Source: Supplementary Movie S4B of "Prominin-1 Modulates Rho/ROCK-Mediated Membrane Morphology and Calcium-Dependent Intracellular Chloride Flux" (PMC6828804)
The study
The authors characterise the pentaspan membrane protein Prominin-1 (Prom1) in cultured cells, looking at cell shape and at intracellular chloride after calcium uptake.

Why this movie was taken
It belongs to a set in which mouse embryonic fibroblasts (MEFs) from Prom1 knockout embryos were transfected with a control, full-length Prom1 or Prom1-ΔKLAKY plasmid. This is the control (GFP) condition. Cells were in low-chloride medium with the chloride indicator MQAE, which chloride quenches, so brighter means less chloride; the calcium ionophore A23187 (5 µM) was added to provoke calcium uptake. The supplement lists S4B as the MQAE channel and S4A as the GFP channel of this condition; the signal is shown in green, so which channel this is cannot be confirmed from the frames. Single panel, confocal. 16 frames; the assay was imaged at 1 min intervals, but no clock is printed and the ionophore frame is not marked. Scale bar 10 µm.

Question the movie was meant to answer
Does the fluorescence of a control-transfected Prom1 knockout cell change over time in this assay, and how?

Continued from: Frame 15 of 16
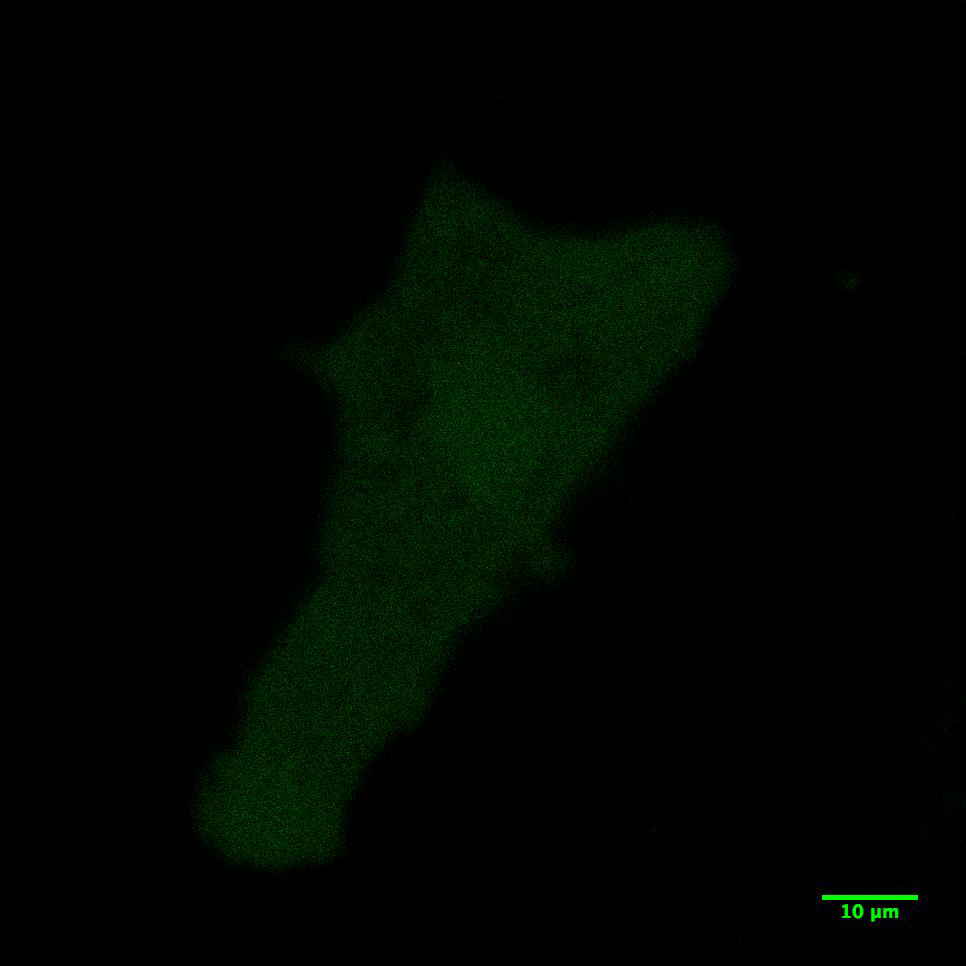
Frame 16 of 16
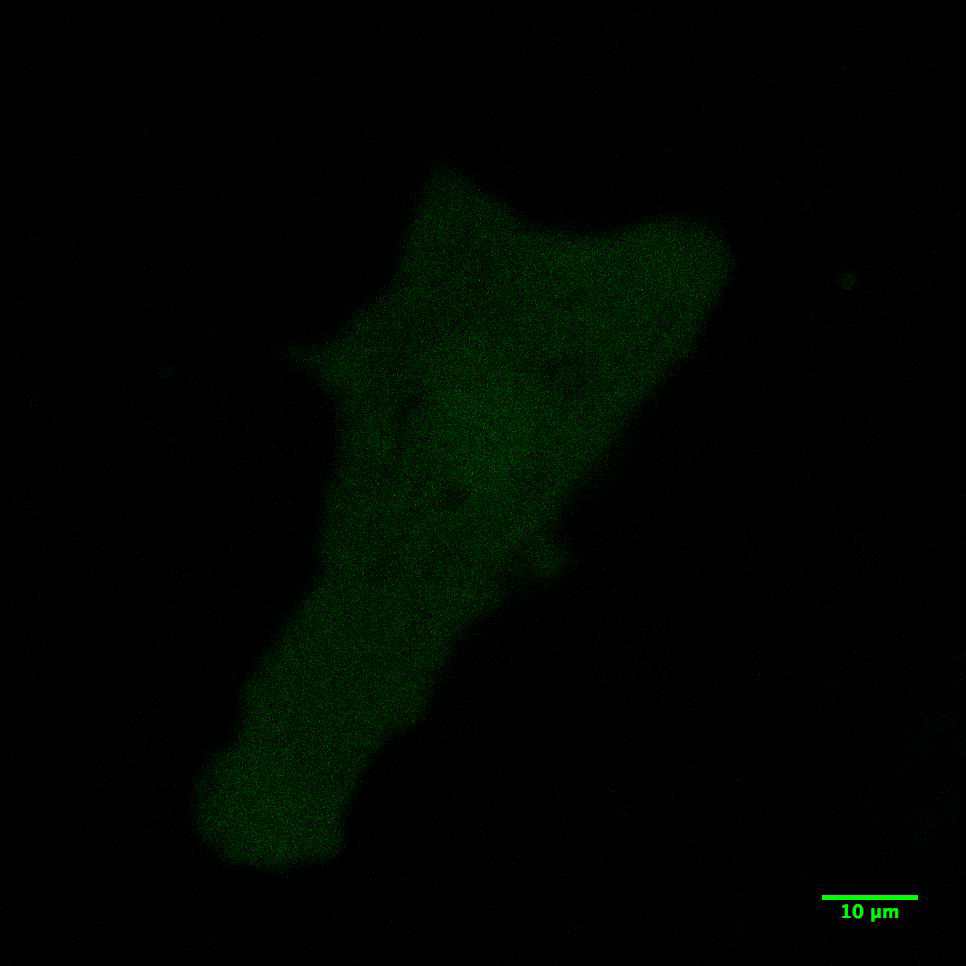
The fibroblast ends the recording spread and intact in outline, with no renewed blebbing. Its corners, tapered process, side knob and lobe stay in place, so adhesions and cortical tension probably remain balanced. The dim patches beside the nucleus, probably organelles that exclude GFP, become more distinct again and the cell's edge sharpens slightly, yet its signal is about 7% lower than at frame 15. Focus therefore does not account for the whole late fade, leaving bleaching, weaker excitation or, less certainly, acidification.

The cell now has about 19% of its frame 1 signal and 13% of its frame 3 peak, after a fall interrupted by rebounds that accompany better focus. Because the signal is probably GFP, this loss says nothing direct about chloride. The companion recording of the same cell, probably the MQAE channel, is about 2.4 times brighter at its end than at its start, in the direction expected for chloride loss, though its focus changes too. One control cell with unmarked ionophore timing cannot show what Prom1 loss does.

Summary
Chloride leaves a fibroblast through channels and transporters, some opened by calcium, and MQAE should brighten when it does. This Prom1-knockout cell carries only GFP plasmid, and the signal shown is probably GFP: it fills the nucleus, while the companion recording of the same cell (S4A) has the dim nucleus and granular cytoplasm of the paper's MQAE-only movie. The supplement's labels may be swapped. Times assume 1 min per frame.

The cell dims partway through the scan at frame 2 (1 min), then at frame 3 (2 min) reaches about 1.4 times its frame 1 signal while carrying round bulges, probably blebs. From frames 4 to 8 the signal falls steeply. The blebs flatten and are gone by frame 6 (5 min), when the outline widens by about 9% and a process appears about 4 µm farther out; by frame 8 the narrow end fills into a rounded lobe. Cortical actin has probably rebuilt and thin sheets spread, although focus moving toward the substrate could exaggerate this. From frames 9 to 16 (8–15 min) the cell holds its shape while its signal pauses, then drops to 19% of the start. It stays attached with no visible rupture.

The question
Yes, the fluorescence changes. It dips at frame 2, peaks at frame 3, then falls strongly through frame 16, with a near-plateau at frames 9–11. The movie shows this clearly, but if the signal is GFP it does not measure chloride.

The dip and peak accompany changes of focus. The long fall probably combines bleaching or weaker excitation with focus drift; acidification is possible. Two other GFP-type movies in the set (S4D, S4F) do not fade comparably, but their settings and proteins differ. In the companion, the probable MQAE signal dims at frames 2–3, about doubles at frame 4 and reaches about 2.7 times its start by frame 12. That fits some chloride loss without Prom1, but the jump coincides with refocusing, so its size is uncertain. Without a marked ionophore frame or replicate cells, Prom1's role cannot be judged here.

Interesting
1. Blebs are prominent at frame 3 and gone by frame 6. In a colon cancer line, a related ionophore prolonged and enlarged blebs [PMC7817837], so if ionophore was present here, this cell may have cleared its calcium or rebuilt its cortex despite it. I am fairly sure of the blebs, unsure of the cause. Image actin, myosin II and a calcium indicator together, with vehicle and blebbistatin controls.

2. GFP falls while the companion's probable MQAE signal rises in the same cell. Opposite trends argue against shared focus or excitation as the whole explanation, but not against GFP bleaching, acidification or dye redistribution. Confidence is moderate. Confirm the channels, then use z-stacks, a pH sensor, a ratiometric chloride sensor and chloride-channel blockers.

3. After blebbing, the cell extends a process and its narrow end becomes a smooth lobe where a very faint film lay from frame 1. The cell may be refilling a thin sheet already in place, without Prom1. I am moderately sure of the shape change, less of the mechanism. Membrane and adhesion markers, with substrate-level imaging in wild-type and rescued cells, would test this.

